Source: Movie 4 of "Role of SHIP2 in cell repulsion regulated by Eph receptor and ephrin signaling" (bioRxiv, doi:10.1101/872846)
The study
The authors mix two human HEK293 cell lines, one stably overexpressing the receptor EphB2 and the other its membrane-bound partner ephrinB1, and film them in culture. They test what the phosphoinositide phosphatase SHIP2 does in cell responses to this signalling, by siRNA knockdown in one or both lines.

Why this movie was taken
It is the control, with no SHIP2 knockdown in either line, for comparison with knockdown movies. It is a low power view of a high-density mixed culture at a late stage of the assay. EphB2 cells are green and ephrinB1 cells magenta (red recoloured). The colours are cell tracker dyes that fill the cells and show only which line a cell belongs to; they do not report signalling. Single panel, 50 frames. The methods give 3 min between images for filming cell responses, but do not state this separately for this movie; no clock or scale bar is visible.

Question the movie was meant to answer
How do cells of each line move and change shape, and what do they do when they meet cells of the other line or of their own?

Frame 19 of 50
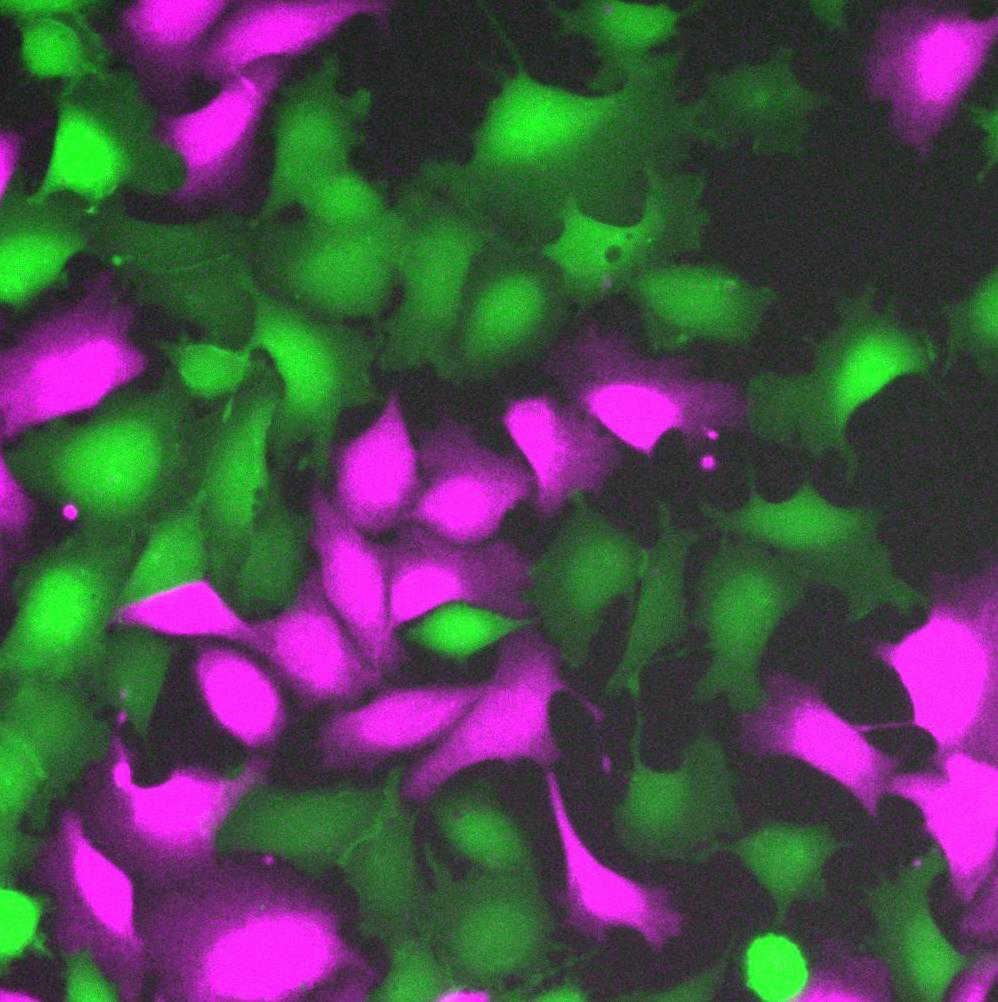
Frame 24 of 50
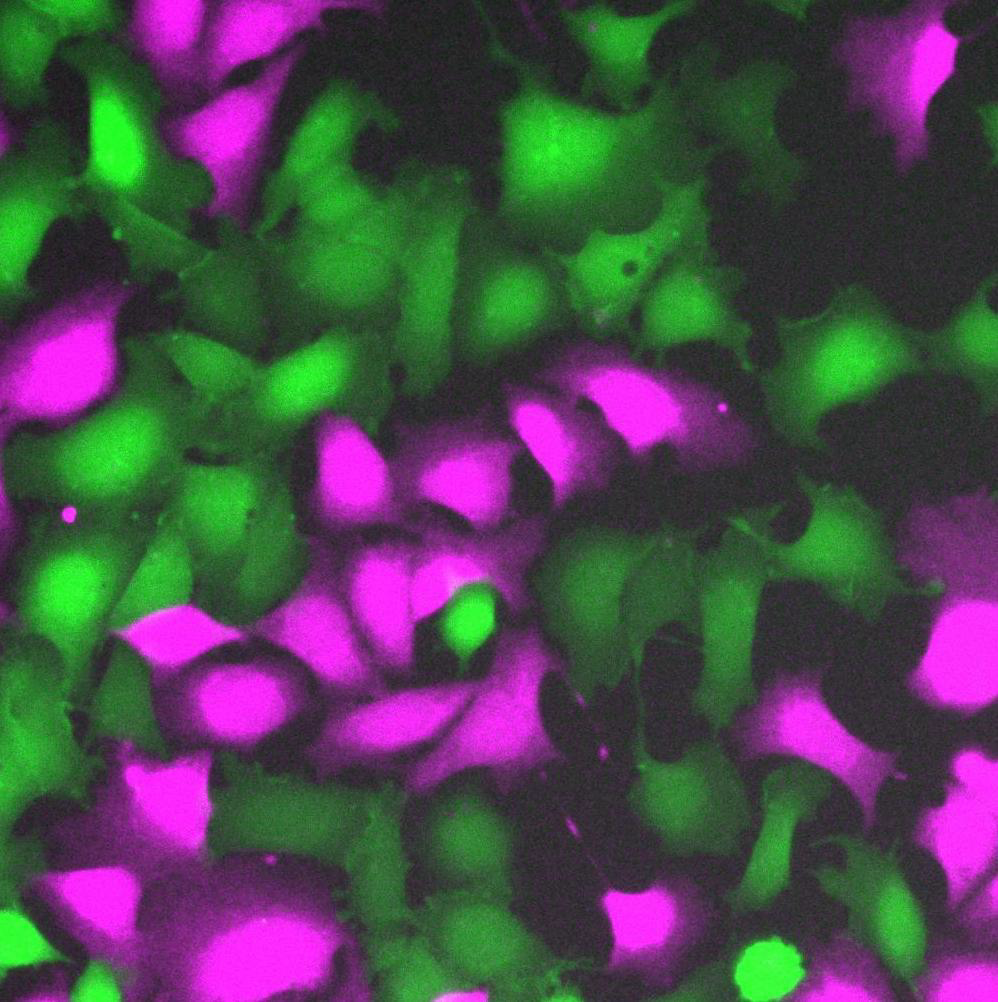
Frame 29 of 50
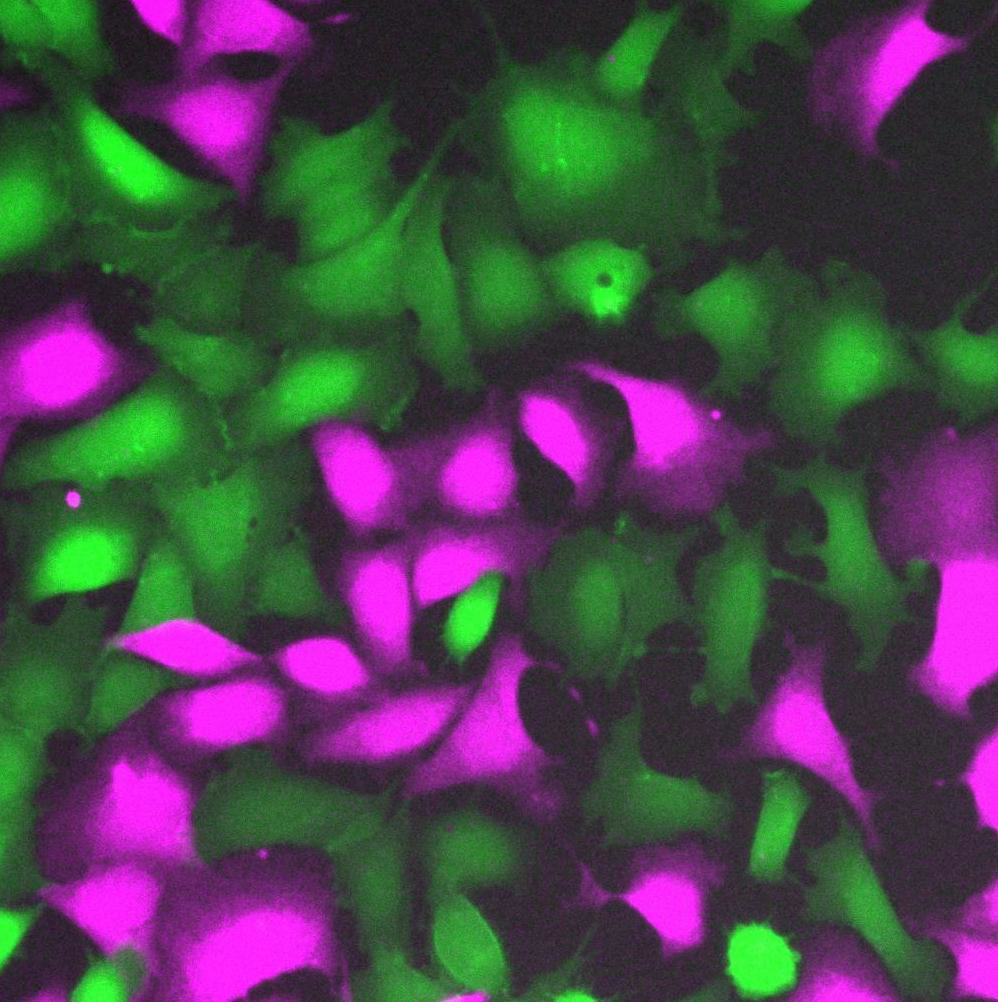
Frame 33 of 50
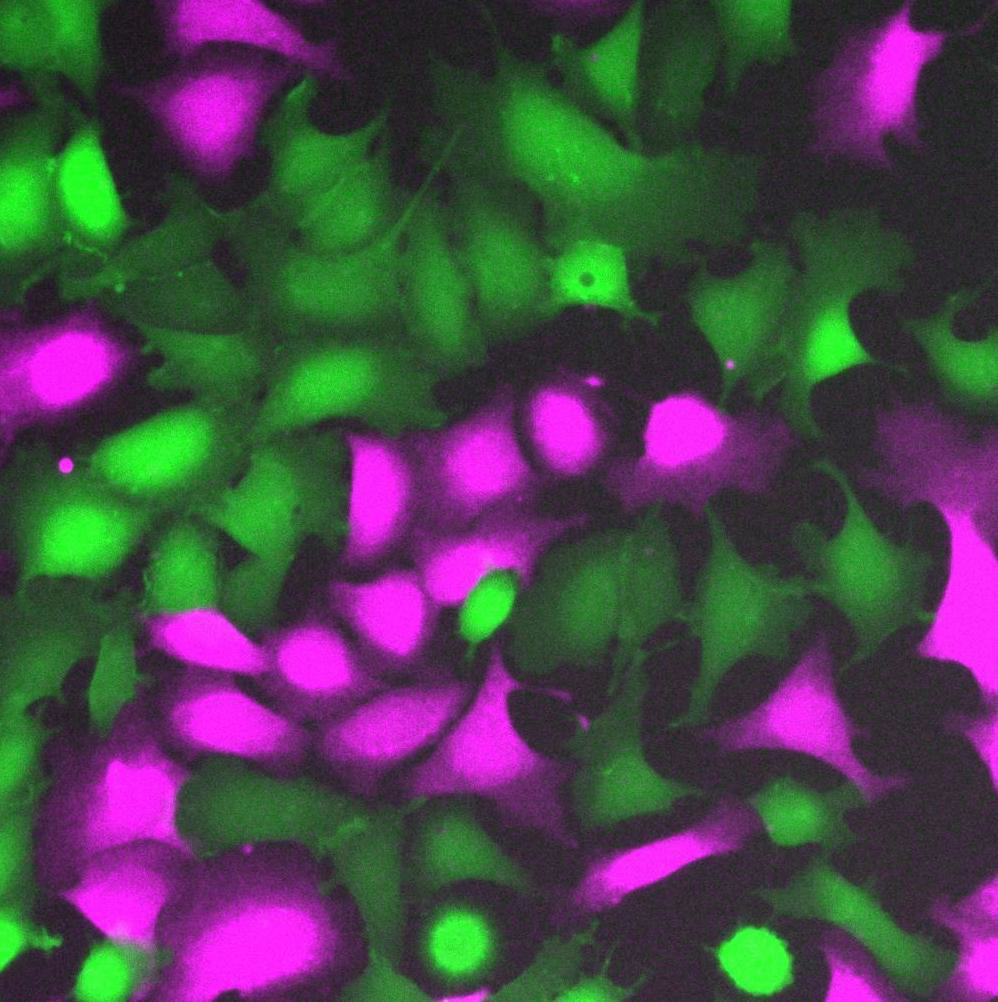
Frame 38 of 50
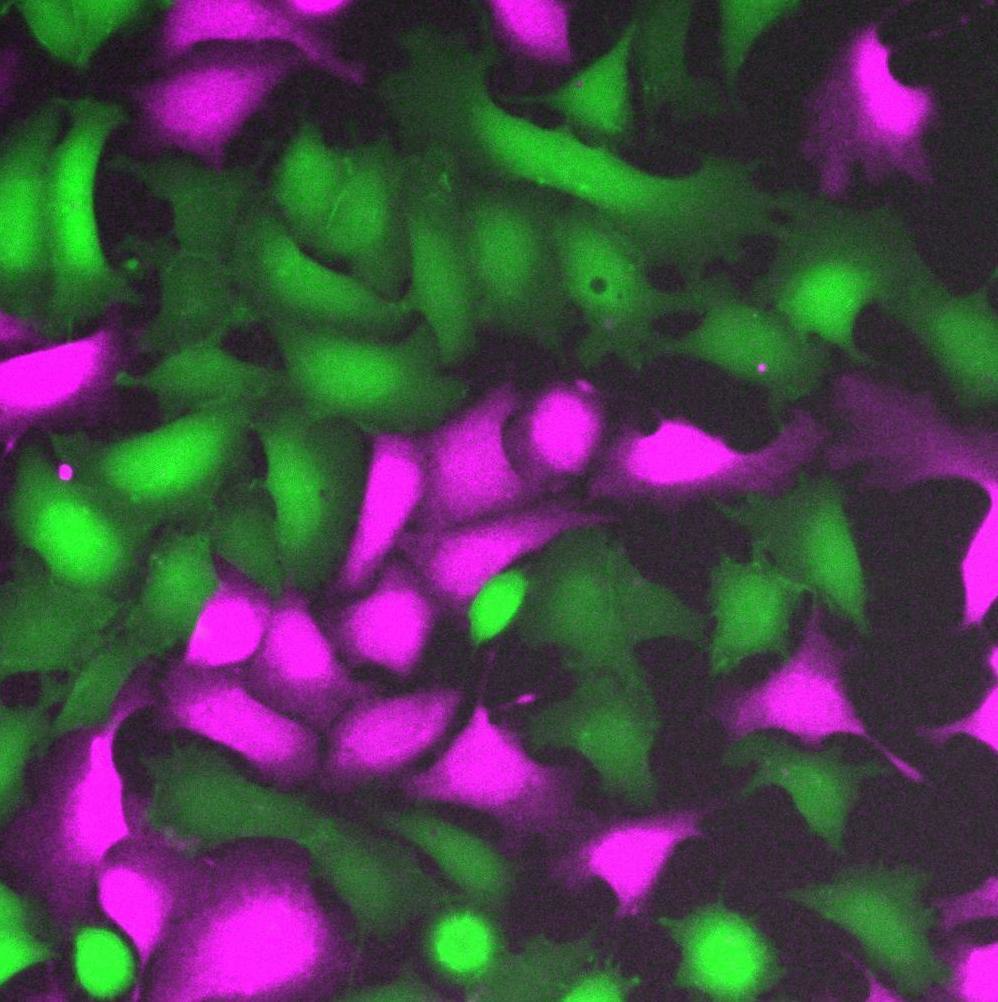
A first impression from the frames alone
A dye-filled ephrinB1 particle is left behind and later lies on or in an EphB2 cell. Seen: specks carrying the ephrinB1 dye lie just off the tip of the end ephrinB1 cell by frame 19, as its edge shortens. One stays nearly still until about frame 31, is displaced toward the EphB2 sheet by frame 33, and from about frame 38 to 50 lies over the spread body of an EphB2 cell. Known: Eph-ephrin contacts can be resolved by trans-endocytosis of membrane and bound protein into the opposite cell. Inference: the EphB2 cell picked up a shed ephrinB1 fragment, so remnants could keep presenting ephrin without a living partner cell. This could contribute to EphB2 contractions that have no visible ephrinB1 contact. Ordinary debris adhering to the surface, or phagocytosis unrelated to EphB2, would look the same.

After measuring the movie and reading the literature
Cell picks up speck from another cell
In one filmed case, a dye-filled speck on the edge of one cell was touched by a thin process of a cell of the other type, moved onto that cell within two frames and was carried about by it, although the movie cannot show whether it was swallowed or merely stuck on.

The tests that would settle the mechanism cannot be run here: no z-sections, no tagged ephrinB1, no EphB2-negative recipients. What follows is one event, 1 of 4 magenta speck tracks on EphB2 cells in this movie and 0 of 9 in Movies 5 and 7.

In this control co-culture an EphB2 cell takes a dye-filled speck from the edge of an ephrinB1 cell. The first reader saw the right object but misplaced its origin and timing. The speck was not abandoned: from frame 20 to 30 it sits on or beside the margin of the end ephrinB1 cell. A speck of like brightness is on that cell in frames 1-5, probably the same one. At frame 31 a thin EphB2 process meets it. Green excess at the speck jumps from 4-18 to 51, then 48. The speck moves 14 and then 37 pixels, while the process still reaches past it. From frame 33 to 50 it lies within the EphB2 outline and its red signal stays constant. Its steps follow the local shift of that cell (pooled r 0.75, p 0.0002) with drift below half a pixel, so it is not fixed to the dish.

Several measurements limit the reading. About half of the speck's squared motion is unexplained by its host, and a cruder centroid gave r 0.28 in x. There is no dark hole in the green, and the speck returns to within 8-10 pixels of the edge in frames 42-44. A second speck seems to leave one EphB2 cell and reach another. Movies 5 and 7 have specks on EphB2 cells, and Movie 5 has green specks on ephrinB1 cells, so speck traffic is not only toward EphB2 cells. Sticky debris explains all this.

The paper shows EphB2 and phospho-EphB2 in vesicles and retraction fibres of fixed EphB2 cells (Figs 5, S2), not transfer of ephrinB1-cell dye, and the passages and legends read do not mention specks. Fig 3 was not opened. Forward transfer of ephrinB1 vesicles has been filmed (PMC6781437), pinched off at the contact; here the piece existed beforehand. Uptake of migrasomes by neighbours is known (abstracts).

Pickup at a process contact and carriage are seen once. Internalisation, EphB2 dependence and any effect on later contractions are untested.

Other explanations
Shares are for the cause of capture. 1. Ordinary sticky debris or non-specific phagocytosis: about 55%. For: two loose specks near frame 19; specks on EphB2 cells in Movies 5 and 7; 3 green tracks on ephrinB1 cells in Movie 5 (0 in Movies 4 and 7), one seeming to move between ephrinB1 cells. Against: the process tip meets the speck on the ephrinB1 cell and the speck then moves along it, but generic processes may do this too.
2. EphB2-ephrinB1 trans-endocytosis or trogocytosis of a bleb: about 25%. For: known for this pair, mainly forward in this paper. Against: a similar speck was present 30 frames before, and this one at least 12 frames before, so it was not pinched off at the contact; the dye does not report ephrin; only 1 event.
3. Migrasome or retraction-fibre remnant: about 10%. Beads on ephrinB1 retraction fibres occur in this movie, but this speck sits on the cell margin.
4. Substrate-fixed speck overrun by the cell, or chance overlap of a floating speck: under 5%. Against: moves 14 and 37 px at contact, then with the cell.
5. Colour bleed or compression artefact: under 3%; the +51 green jump coincides with the process and is gone from 33.

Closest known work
Nearest: PMC6781437 (opened, passages): live imaging of ephrinB1-deltaC-mCherry vesicles pinched from donor HeLa cells into EphB2 responders. Same: direction and live transfer. Differs: tagged ephrin, vesicles formed at the contact, surface stain separates inside from outside. Left as new: one case in which an already-formed dye speck is taken up at a process contact; mechanism unknown.
PMC5836524 (opened, passages): EphB2/ephrinB1 trans-endocytosis through clathrin and Eps15R in Co115 co-cultures; no speck capture in passages read.
PMC5550979 (opened, passages): the same HEK293 assay and dyes; repulsion measured, no speck transfer in passages read.
PMC9023195, PMC10718147 (abstracts only): migrasomes taken up by neighbouring cells; this speck is not seen on a fibre.
PMC2518865 (abstract only): virus particles move along HeLa protrusions; similar transport, different cargo.

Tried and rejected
Early trackers jumped to the saturated ephrinB1 cell at frame 33 or lost the speck at 36; re-seeded by eye at 12 frames in a check, so the track is not fully automatic. The green-intensity peak was a poor centroid; local patch matching replaced it, chosen after that weaker result. Its patch can include neighbouring cells, and match quality fell to 0.81 at frame 40. The permutation test ignores serial correlation between steps. A loose detector (26, 52 and 37 magenta-on-green tracks in Movies 4, 5 and 7) mixed specks with texture and was not used for counts. The stricter one recovered the known speck in 18 of 18 frames; its counts (magenta-on-green 4, 2, 7; green-on-magenta 0, 3, 0) are small, threshold dependent, include split tracks and fibre pieces, and support no comparison between conditions. The first flow calculation stopped on a software error. One script gave no output.

